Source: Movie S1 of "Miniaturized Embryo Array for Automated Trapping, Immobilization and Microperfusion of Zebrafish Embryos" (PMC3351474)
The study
The authors design a one-layer transparent PDMS chip bonded to a glass slide, meant to position and hold single zebrafish embryos during perfusion and imaging. They test it by flow simulation and with living embryos.

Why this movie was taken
To film the loading step. The chip has a serpentine main channel, 48 embryo traps in 12 rows, a small suction channel joining each trap to the main channel, and deflectors at the row ends. A pump at the outlet draws medium through at 1 ml/min. In the general method, embryos in intact chorions (6-24 h post-fertilization) are aspirated one by one, about 5 s apart. Embryos here are living and stained with 0.04% Trypan Blue, only to make them visible; blue does not report a biological signal. Single view of the chip in ordinary light, probably a camera with macro lens. Strain, exact stage, chip tilt and frame interval are not stated for this movie; no clock or scale bar.

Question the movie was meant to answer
How do embryos move through the chip under flow, and where do they end up?

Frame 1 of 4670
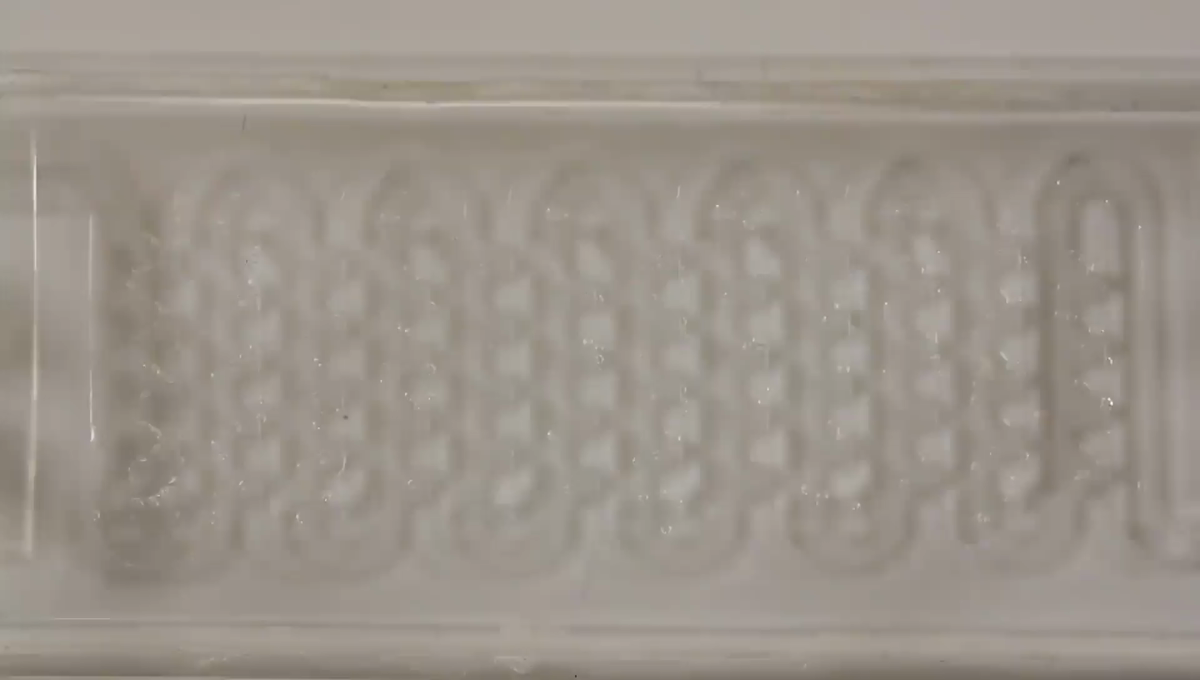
The system is a living zebrafish embryo, still inside its chorion, carried as a passive passenger through a millimetre-scale flow channel. At 6-24 h post-fertilization, an embryo typically runs from gastrulation to a tailed body on a large yolk cell. The chorion around it, a tough, porous, acellular envelope just over 1 mm across, makes each one a nearly uniform sphere, slightly denser than water. Embryos this young cannot swim, and any late twitching happens inside the envelope, so drag, gravity and wall contact should decide where they go. Oxygen and solutes reach them through the chorion, which is why steady perfusion suits them.

The pump draws medium along the serpentine, and each trap's suction channel diverts part of it. An empty trap should therefore pull a passing embryo in, while a seated chorion should plug the outlet and send the next one onward. The movie tests whether living embryos obey this, and whether the chorion withstands the pull.

For now the chip appears unloaded: the serpentine and rows of traps show no stained, embryo-sized sphere, and the scattered specks are far too small to be embryos. One still frame cannot show whether medium is already flowing.

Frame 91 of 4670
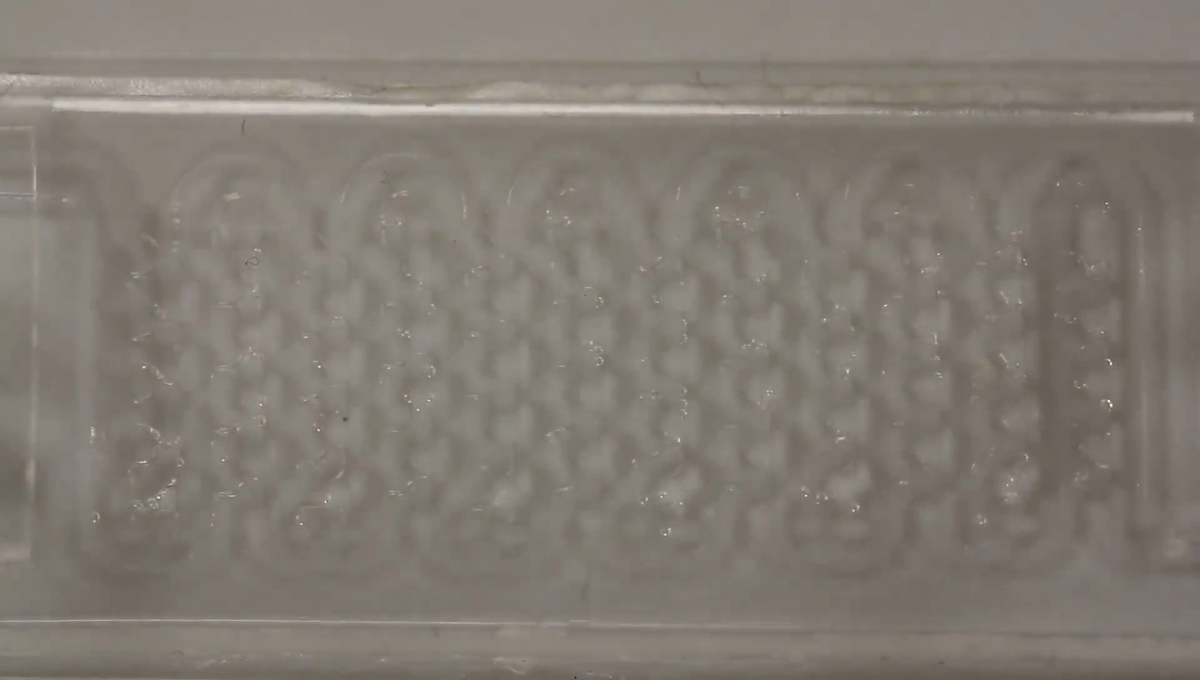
No embryo has entered yet, so the traps have had nothing to capture and the living part of the system has not begun to respond. No stained, chorion-sized sphere appears in the serpentine or in any trap. The whole view dims, including the area outside the chip, so this is a change in lighting rather than Trypan Blue arriving with the medium.

The small bright specks and the few dark ones keep their places along the channels and traps. They are probably fixed to the chip or its surface, so they cannot serve as flow tracers, and whether medium is already moving remains unknown. If the pump is running, every trap is open and its suction channel should be drawing some medium. The first chorion to arrive would then meet an empty array, the simplest test of whether suction or the main stream decides its path.

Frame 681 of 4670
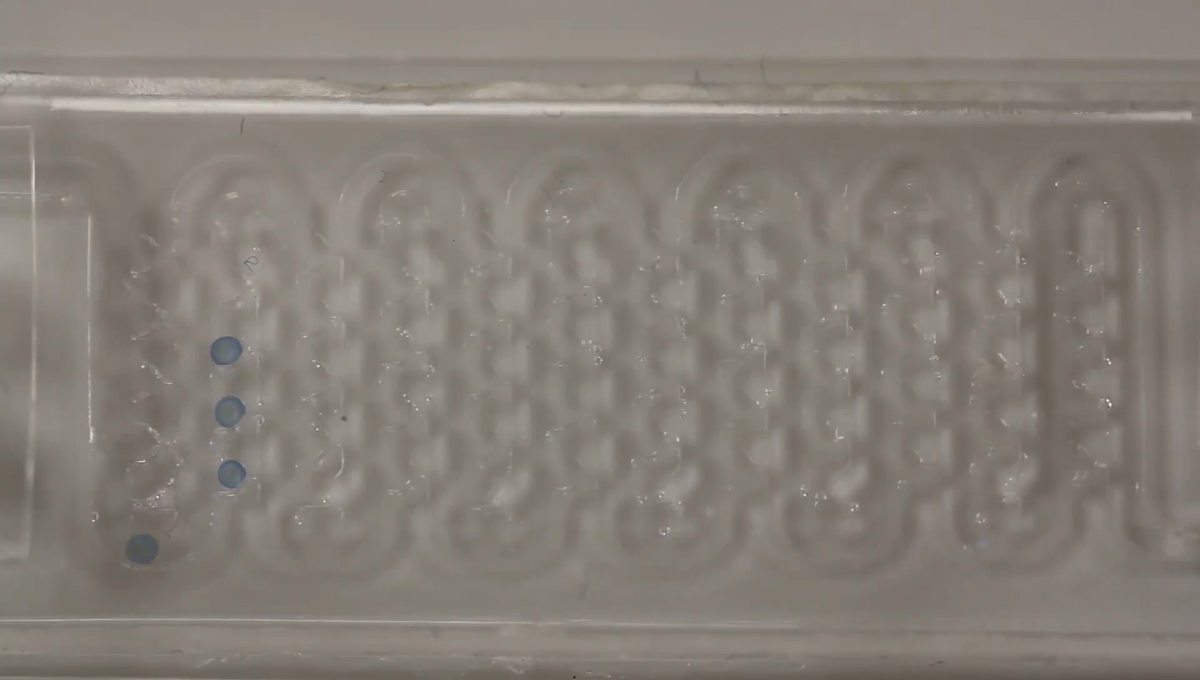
Flow is now delivering embryos, and a trap row is filling in order of arrival. The first chorion rounds the bend at the near end of the array and stops in the first position beyond it, where it stays put as later embryos pass. The second stops one trap farther along. A third now sits one trap spacing beyond that, though its hold still needs a later frame to confirm, and a fourth is entering the bend.

This fits the predicted rule: suction draws a chorion into an open trap, and the seated sphere probably blocks that outlet enough for the main stream to carry the next one past. Contact with the wall or tilt could help, so suction is not isolated here. The row before the bend remains empty although embryos appear to have travelled alongside it, so an open trap may not always capture.

The seated chorions look round and unbroken, with no visible collapse under the pull. That says nothing yet about embryo health.

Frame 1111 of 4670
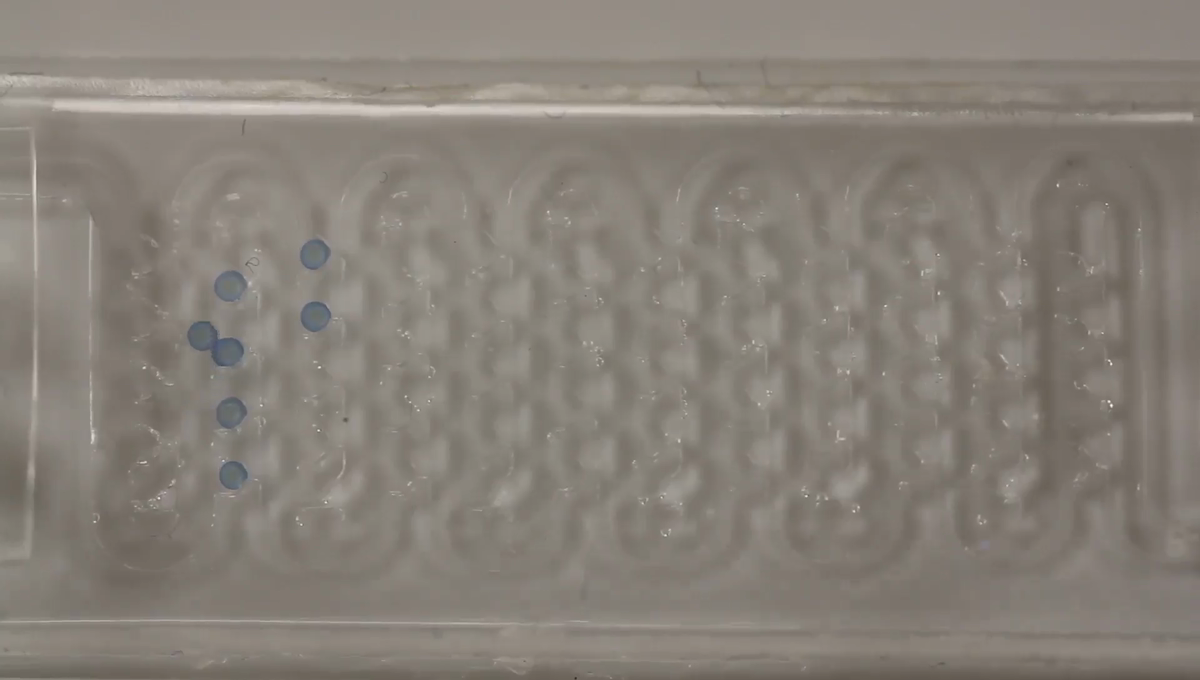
Embryos keep finding open traps, and the first row to load now holds four. The third chorion has not moved, confirming its hold, and a fourth has settled in the next position. With that row occupied, later arrivals travel close beside the seated chorions, round the far bend and begin filling the next row. This supports plugging: an occupied trap probably draws too little medium to pull in a second embryo. A seventh is now passing the third seated one, which stays put even with the two almost touching.

Filling is not strictly in order of arrival, as I suggested earlier: in the new row the first embryo apparently passed an empty trap and seated one position farther on, and the next embryo filled the gap. Capture at an open trap is therefore probably a matter of chance, depending on how close a chorion passes to the suction inlet.

The row before the near bend is still empty after more passes, which suggests a local cause such as weak suction or geometry. Seated chorions remain round.

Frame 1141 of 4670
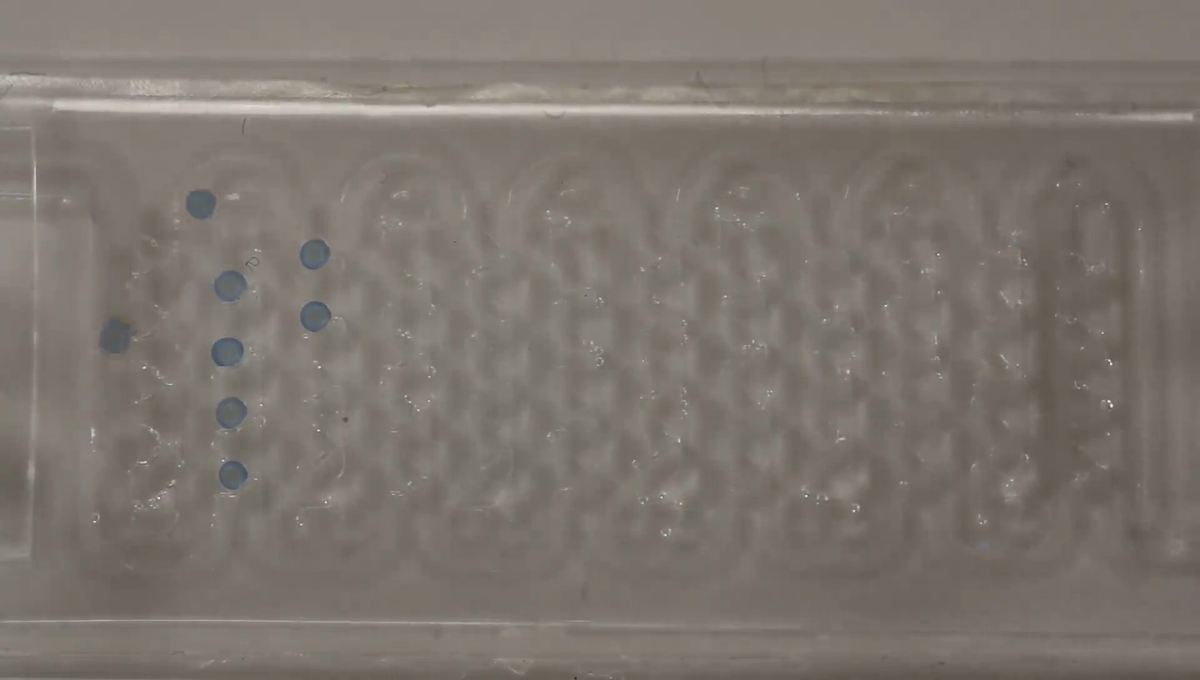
The occupied row keeps passing newcomers onward. The seventh embryo slips past the third and fourth seated chorions and enters the far bend. It creeps along the row at an even pace, less than half a trap spacing per eight frames, then moves about three times faster once past the fourth. Because the crawl lasts along the row rather than at one trap, contact drag or a weaker main stream there is a likelier cause than residual pull from the third trap. The four seated chorions do not shift, so near-contact with a passing neighbour is not enough to dislodge them.

An eighth embryo has come in along the still-empty first row and reached about mid-row, passing open traps at a faster pace than the seventh managed in its row. The first row's failure to capture may therefore partly reflect fast transit, with suction having too little time to draw a chorion sideways, though weak local suction remains possible. Neither free embryo advances over the last few frames. That may be a repeated image, so I would not call the eighth captured. The next row still holds two.

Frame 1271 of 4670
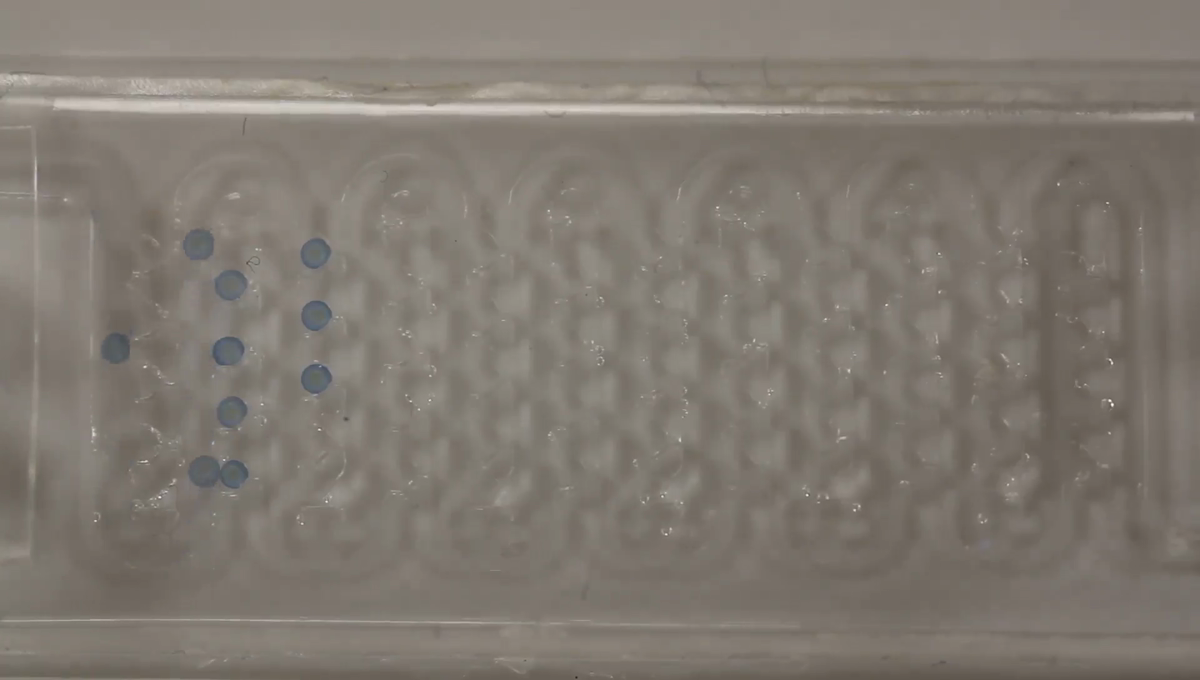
The seventh embryo is captured, showing the step that suction should produce. After the far bend it passes the two occupied traps, draws level with the first open one, then shifts sideways into it and stays. The second loading row now holds three neighbours, while the first still holds four.

The eighth was only in transit: it leaves the entry row, rounds the near bend and slides past all four seated chorions, speeding up along the row. A ninth follows and now touches the first seated chorion; a tenth has entered. None of the seven held embryos shifts, consistent with plugged traps pulling weakly on newcomers while holding their occupants.

I should correct my fast-transit idea: the seventh covered its route to the trap faster than the eighth or ninth moved along the entry row, yet was caught. Weak local suction or entry geometry now better explains that empty row. Newcomers now enter about every 65-70 frames, after gaps of 90-180 for the earlier ones, so feeding is uneven and probably sets the loading pace.

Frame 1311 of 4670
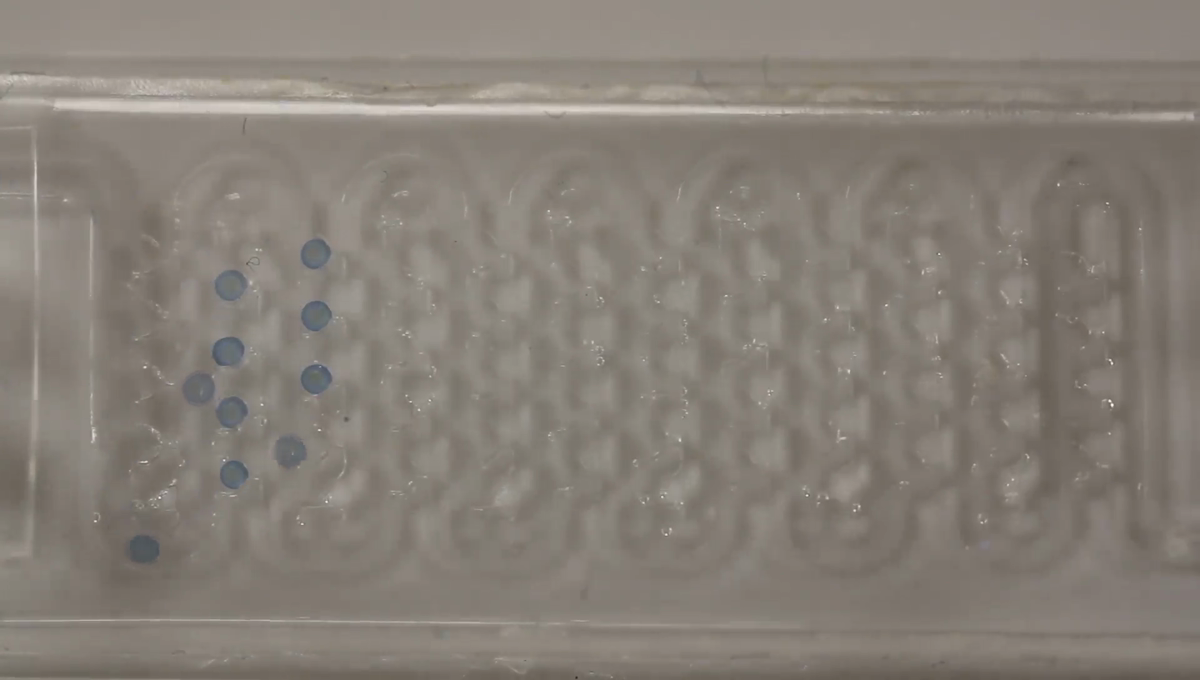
The occupied traps go on passing newcomers forward, and the eighth embryo reaches the next vacancy. It rounds the far bend and runs quickly past all three held chorions of the second loading row. Near the first open trap it slows to roughly half speed and edges slightly toward it. That fits suction beginning to take hold, but it is not seated, and the seventh's sideways step has yet to be repeated.

The ninth lags: it creeps off the first seated chorion, moves faster across the gap, then slows again as it squeezes past the second. The eighth came about as close to a held chorion in its row without slowing, so brief contact alone may not cause the drag. Incompletely plugged traps could still leak a weak pull, or a chorion may catch between neighbour and wall.

The tenth crosses the rest of the entry row uncaptured and enters the near bend, another miss for those open traps. All seven held embryos stay put and their chorions remain round.

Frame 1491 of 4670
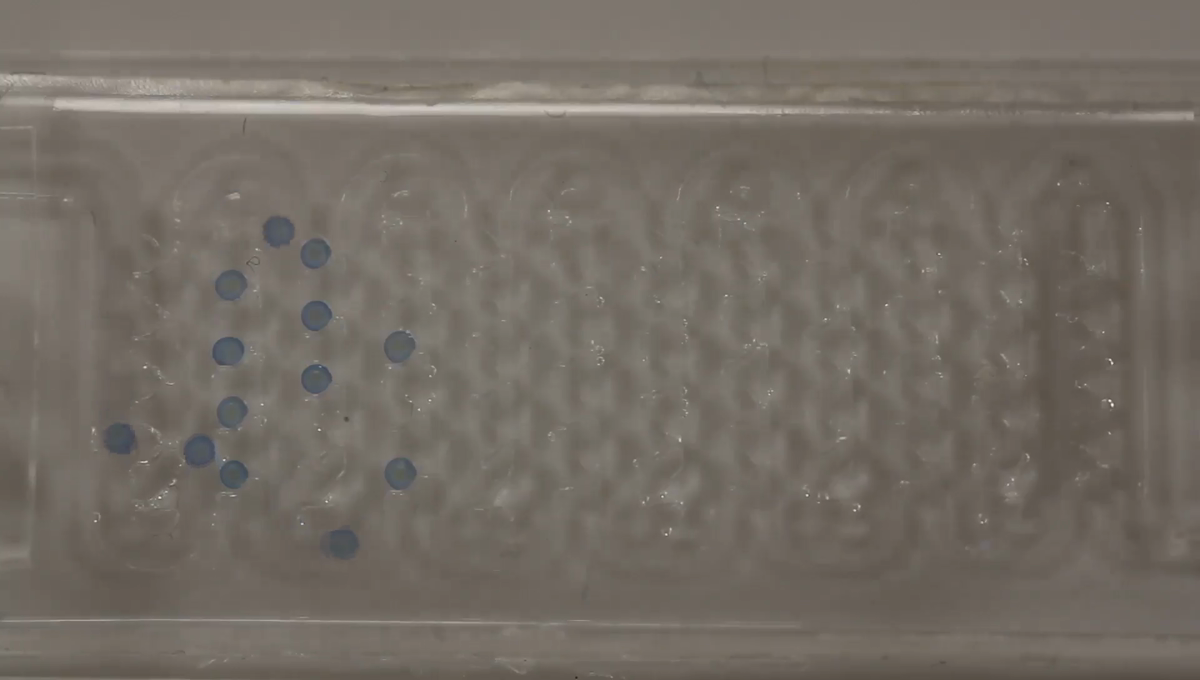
The array keeps filling downstream, but it leaves vacancies behind. The eighth embryo did not take the open last trap of the second loading row: it rounded the bend and seated in the first trap of the third row, so slowing beside an open trap is not capture. The ninth and tenth also slow as they pass that trap and escape, which suggests that its outlet draws medium but too weakly to hold them. The ninth continues past the seated eighth and an open second trap, then shifts sideways into the third and stays, repeating the seventh's capture step. Nine embryos are now held.

An open trap is therefore not sufficient for capture. If each suction channel rejoins the next row, the trap just before a bend probably has the smallest pressure drop and weakest pull, though the first loading row's equivalent did capture.

Free embryos crawl past the four seated chorions there but sweep about three times faster along the second row, perhaps because they have less contact. Newcomers still cross the entry row uncaptured. Held embryos stay put, with chorions visibly round.

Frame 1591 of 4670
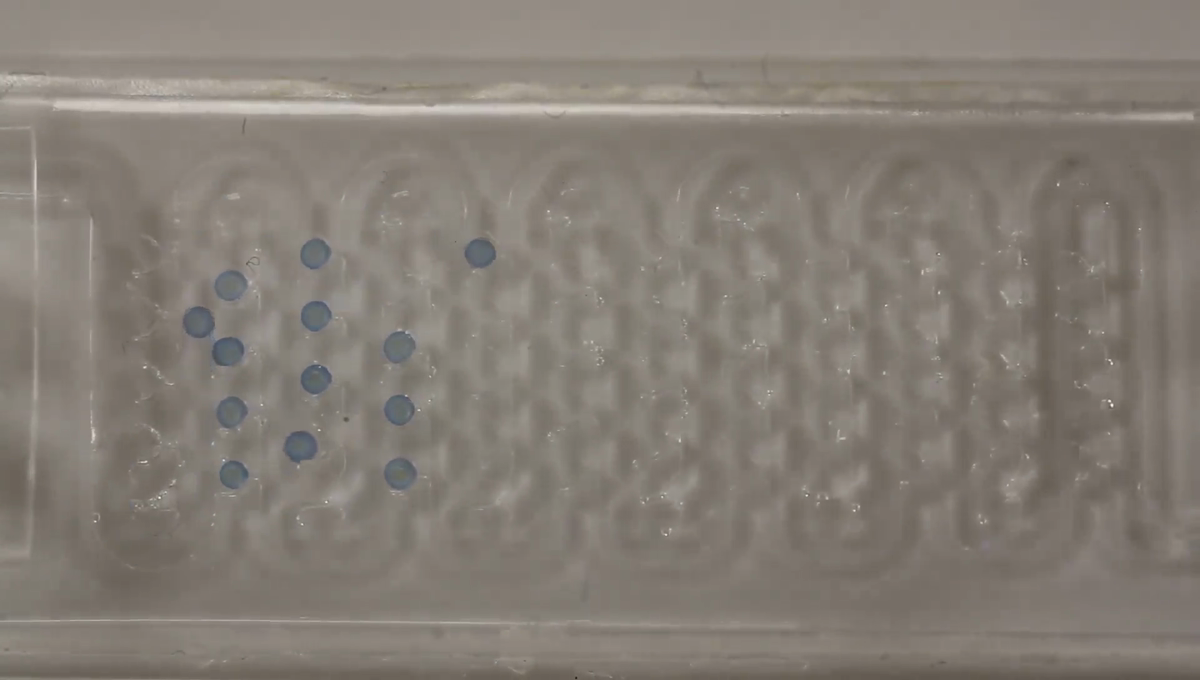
The array still loads by chance capture rather than strict order. The tenth embryo, rounding the bend into the third row, passes the seated eighth, draws level with the second trap and shifts sideways into it. It fills the vacancy the ninth skipped, so that trap was working and one miss does not mean it lacks suction. Ten embryos are now firmly held.

The eleventh misses the last trap of the second row and then the last open trap of the third. It turns the far bend and now lies in line with the first trap of the fourth row, probably seated but needing a later frame. Repeated misses at the trap before a bend favour a weak pull there. The twelfth is now beside the second row's open last trap and nearer to it than its earlier path, though the eighth's similar approach failed.

The thirteenth crawls past the first loading row. No embryo follows it in the entry row, so supply has paused. Held chorions stay put and round.

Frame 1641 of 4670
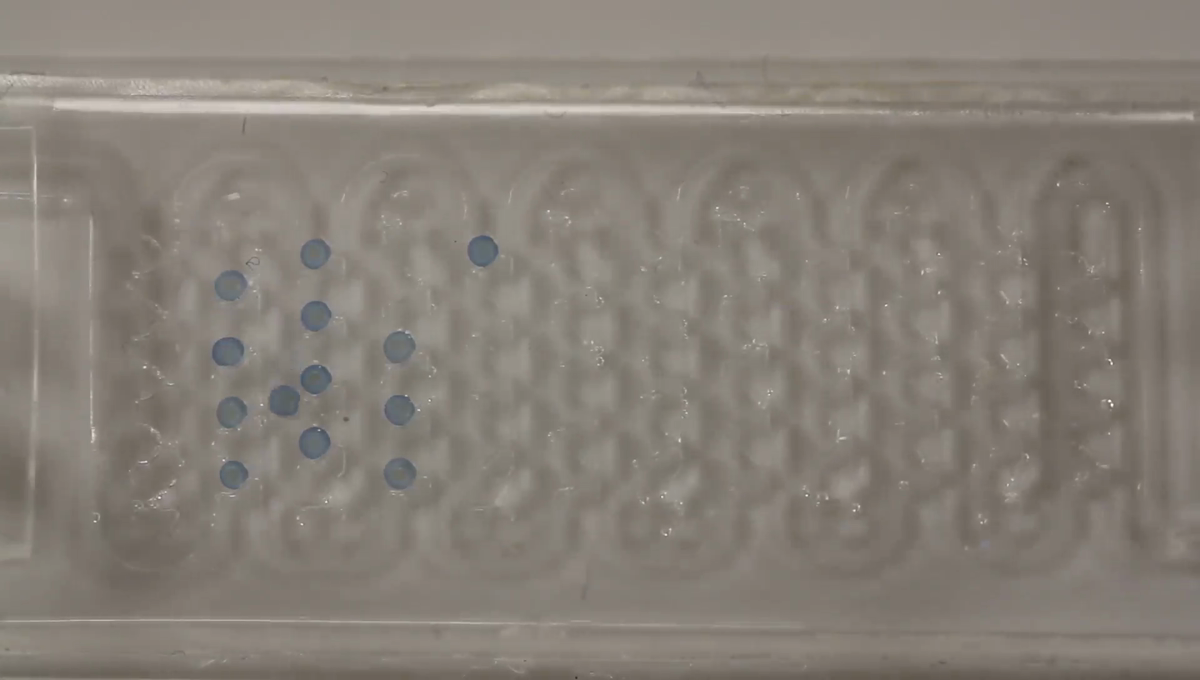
The second loading row is now full, because the twelfth embryo completes the capture that the eighth failed to make. It shifts sideways into the last trap before the bend and stays there. This trap missed four earlier embryos, so its suction works but succeeds less often; a weak pull that depends on how close the chorion passes is still the likely explanation. The eleventh also holds in the first trap of the fourth row, confirming its capture and bringing the held total to twelve.

The thirteenth is the only free embryo. It leaves the first loading row, rounds the bend and passes the second row's held chorions at one trap spacing or more per eight frames, two and a half to three times its pace in the row before. It draws very close to seated neighbours without stopping or displacing them, again consistent with plugged traps exerting little pull. No newcomer is visible in the entry row, so the supply pause continues. Held chorions remain visibly round.

